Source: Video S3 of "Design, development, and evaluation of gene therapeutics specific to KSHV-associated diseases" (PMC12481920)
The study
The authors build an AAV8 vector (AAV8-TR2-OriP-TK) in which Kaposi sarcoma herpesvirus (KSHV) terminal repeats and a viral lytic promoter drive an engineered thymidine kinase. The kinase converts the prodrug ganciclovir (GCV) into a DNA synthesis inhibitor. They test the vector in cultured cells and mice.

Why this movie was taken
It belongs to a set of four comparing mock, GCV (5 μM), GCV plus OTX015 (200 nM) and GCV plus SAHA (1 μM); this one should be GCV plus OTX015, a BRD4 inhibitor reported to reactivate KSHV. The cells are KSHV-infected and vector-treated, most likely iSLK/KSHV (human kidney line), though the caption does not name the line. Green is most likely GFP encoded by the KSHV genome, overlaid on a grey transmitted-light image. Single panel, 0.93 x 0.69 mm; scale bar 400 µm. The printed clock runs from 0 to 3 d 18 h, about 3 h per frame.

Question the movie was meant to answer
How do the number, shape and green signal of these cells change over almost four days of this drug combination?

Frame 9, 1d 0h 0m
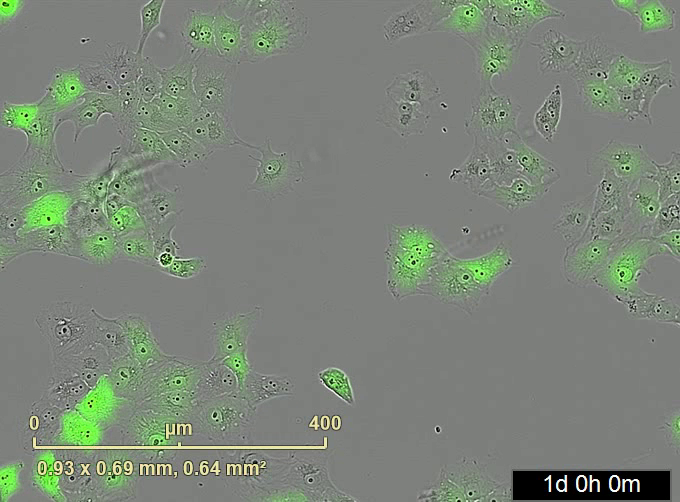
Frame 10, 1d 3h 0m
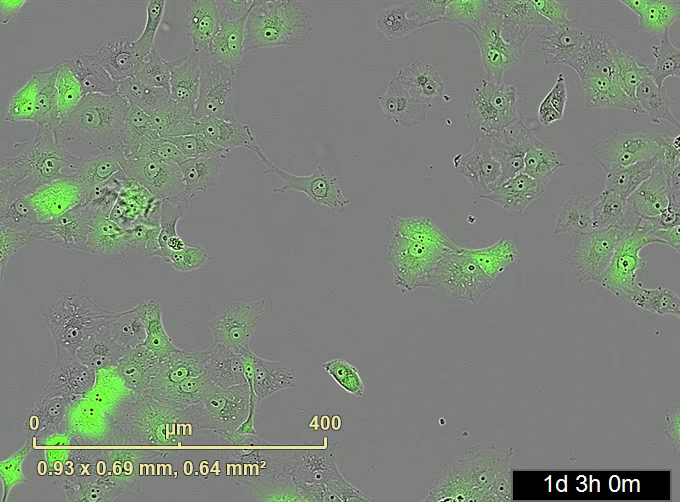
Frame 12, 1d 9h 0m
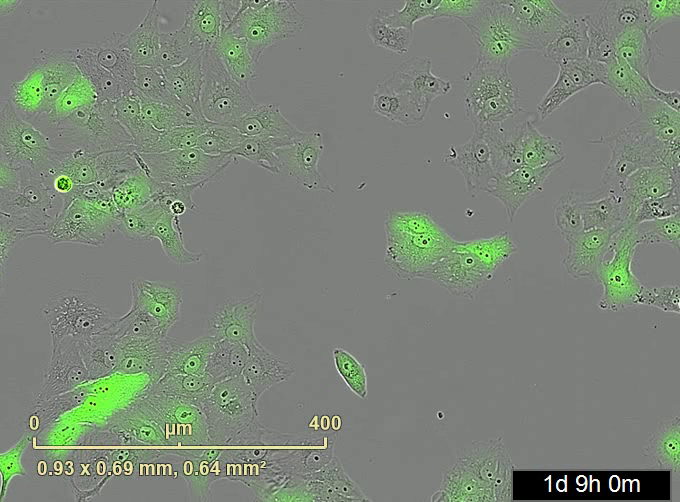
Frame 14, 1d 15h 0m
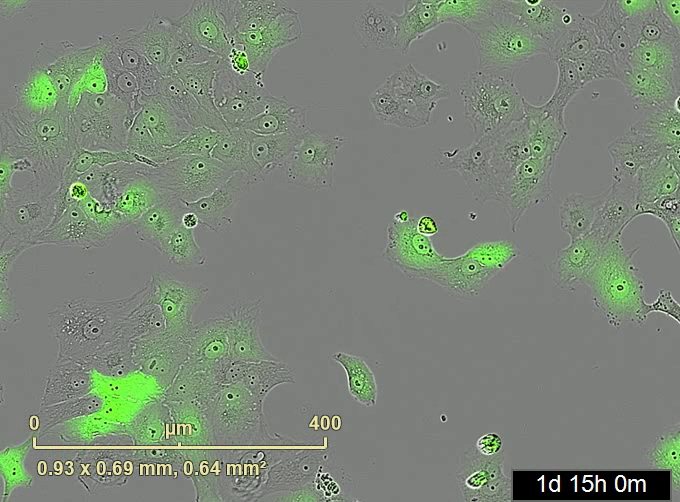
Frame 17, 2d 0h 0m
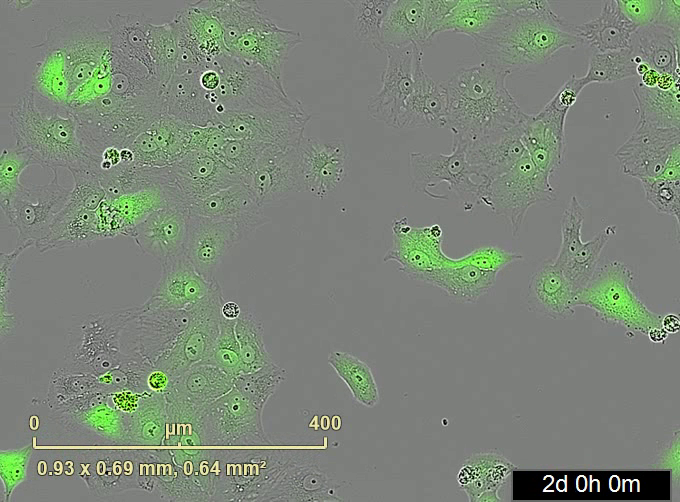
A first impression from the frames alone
Cells and nuclei keep enlarging after division stops. Frames: clear mitoses end by about 1d 0h. Covered area still rises from about 47% to about 57% by 2d 0h, while flat cells fall from about 100 to about 85. My earlier measurements put the broadest late cell above 100 µm and the clearest late nuclei near 35 µm, against under 20 µm at the start. Freed space can explain wider cells but not easily wider nuclei. Inference: growth continues without division (S/G2 arrest, endoreplication or senescence). If so, the survivors may be a drug-tolerant, possibly polyploid and still KSHV-positive remnant, which matters for a therapy meant to clear infected cells. Broad cells also fill the presumed ganciclovir-only movie, so OTX015 may not be needed. Nuclear flattening remains an alternative.

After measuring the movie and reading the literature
Cells and nuclei broaden after division stops
After clear cell divisions fade at about one day of treatment, attached cells cover nearly three times more area each and their nuclei look about twice as large in outline; ganciclovir alone gives a similar picture, and whether the nuclei truly grow or only flatten was not tested.

The decisive tests, nuclear volume and DNA content, cannot be run on these movies, and no density-matched control exists. What follows concerns outlines.

The observation stands. In the GCV plus OTX015 movie, dividing cells and fresh doublets appear in the first day and I saw no clear ones in frames 9-16. Covered area still climbs from 45% at 1d 0h to 57% at 2d 0h, while attached nuclei fall from about 89 to 68, then 33 at 3d 0h. Cover per cell therefore rises from about 2,700 to 7,700 um2.

Nuclear outlines broaden as well. On shuffled crops the median diameter was 18.1 um at 1d 0h (n=10), 23.2 at 2d 0h (n=24) and 26.3 at 3d 0h (n=14), a doubling of projected area. Three of four nuclei followed in time grew, one of them by little more than reading error; the fourth stayed near 24 um. Against this, unsupervised and contour-based measurements showed no steady rise; overlays show they often traced the wrong edge. Only a third of the early crops were readable, so early sizes may be biased.

Ganciclovir alone gives the same picture: 20.9 to 26.7 um, p=0.054 with clear outlines (n=7 and 7) and 0.009 with uncertain ones. SAHA-treated cells look broad by eye. Mock cells crowd the field and mostly stay small, but were not measured. OTX015 is probably not required.

The simplest account is that activated ganciclovir damages replicating DNA, so cells stop dividing yet go on growing. The paper's DNA damage, replication and apoptosis terms under vector plus ganciclovir fit. But nucleus and cell broaden in proportion up to 2d 0h, as plain flattening would produce. S/G2 arrest, endoreplication and senescence are untested.

Calling the cells drug-tolerant survivors is not supported here. Cover collapses to 25%, and three of four followed cells could not be followed to the end, though lost tracks are not proven deaths. The upper-left giant lasts to frame 31. Under ganciclovir alone 58% cover remains, so a remnant question fits that movie better.

The source is the only paper I opened. It uses the videos for growth inhibition, and Figure 3E shows broader cells unmeasured. Searches returned no measurement of this kind, from openings only. Enlargement after blocked replication is familiar, so this is real but ordinary.

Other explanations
1. Spreading and flattening only, no true growth: about 25% as the whole account, likely a contributor. FOR: nuclear to cell area ratio stays about 9.5% from f9 to f17 and falls to about 7% at f25. AGAINST, weakly: over half the field was already empty at f9 while nuclei were small. Not excluded; these images give no volume.
2. Selective survival of already large cells: about 5% as the whole account. AGAINST: 3 of 4 followed nuclei grew; the f9 clear maximum (20.5 um) is below the f17 median (23.2). FOR: with uncertain outlines one f9 nucleus reaches 23.7 um, and only 10 of 30 f9 crops were readable.
3. Visibility or focus artefact: about 5%. FOR: readable fraction rises from 10 of 30 to 24 of 30 as cells flatten. AGAINST: same-cell tracks.
4. Endoreplication, polyploidy or senescence: would be a form of the growth account, about 20% for some cells; needs DNA content, EdU or SA-beta-gal, none available.
5. OTX015 effect: probably not needed, given the GCV-alone movie; an added effect cannot be excluded without an OTX015-only movie.
6. Lytic KSHV nuclear change: a few percent; no lytic marker in the movie.

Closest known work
Nearest paper opened: PMC12481920 (the source). Same cells and drugs; growth inhibition, DNA damage and apoptosis signatures, and images of broader cells (Fig 3E). What is left as new is only the measured rise in nuclear outline and cover per cell, in its own videos. No other paper was opened. Seen only as search openings: PMC4951338 (TK/GCV killing and p53), PMC6413063 and PMC5503529 (TK/GCV toxicity), PMC9582513 (G2/M damage checkpoint review); no size data in those openings. From memory, an unchecked lead: older reports of S or G2-M arrest with enlarged, flattened cells under HSV-TK/GCV. That cells enlarge when replication is blocked while growth continues is established knowledge.

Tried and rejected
Unsupervised nuclear outlines by circular dynamic programming gave 33 um at f1 and 22-25 um from f5 to f29, with no rise. Overlays show many contours on cell edges and vacuoles, so I do not count it either way. Accepting only good contours blind gave 20.7 um (f9, n=3), 19.6 (f17, n=5), 24.2 (f21, n=4), 18.5 (f25, n=3), 22.9 (f29, n=4), uneven and too few; f25 there goes against the trend, because small contours were kept. Automatic tracking failed on some seeds, including one that ran onto bare background. Frame 1 nuclei were unreadable. Mock and SAHA nuclei were not measured.

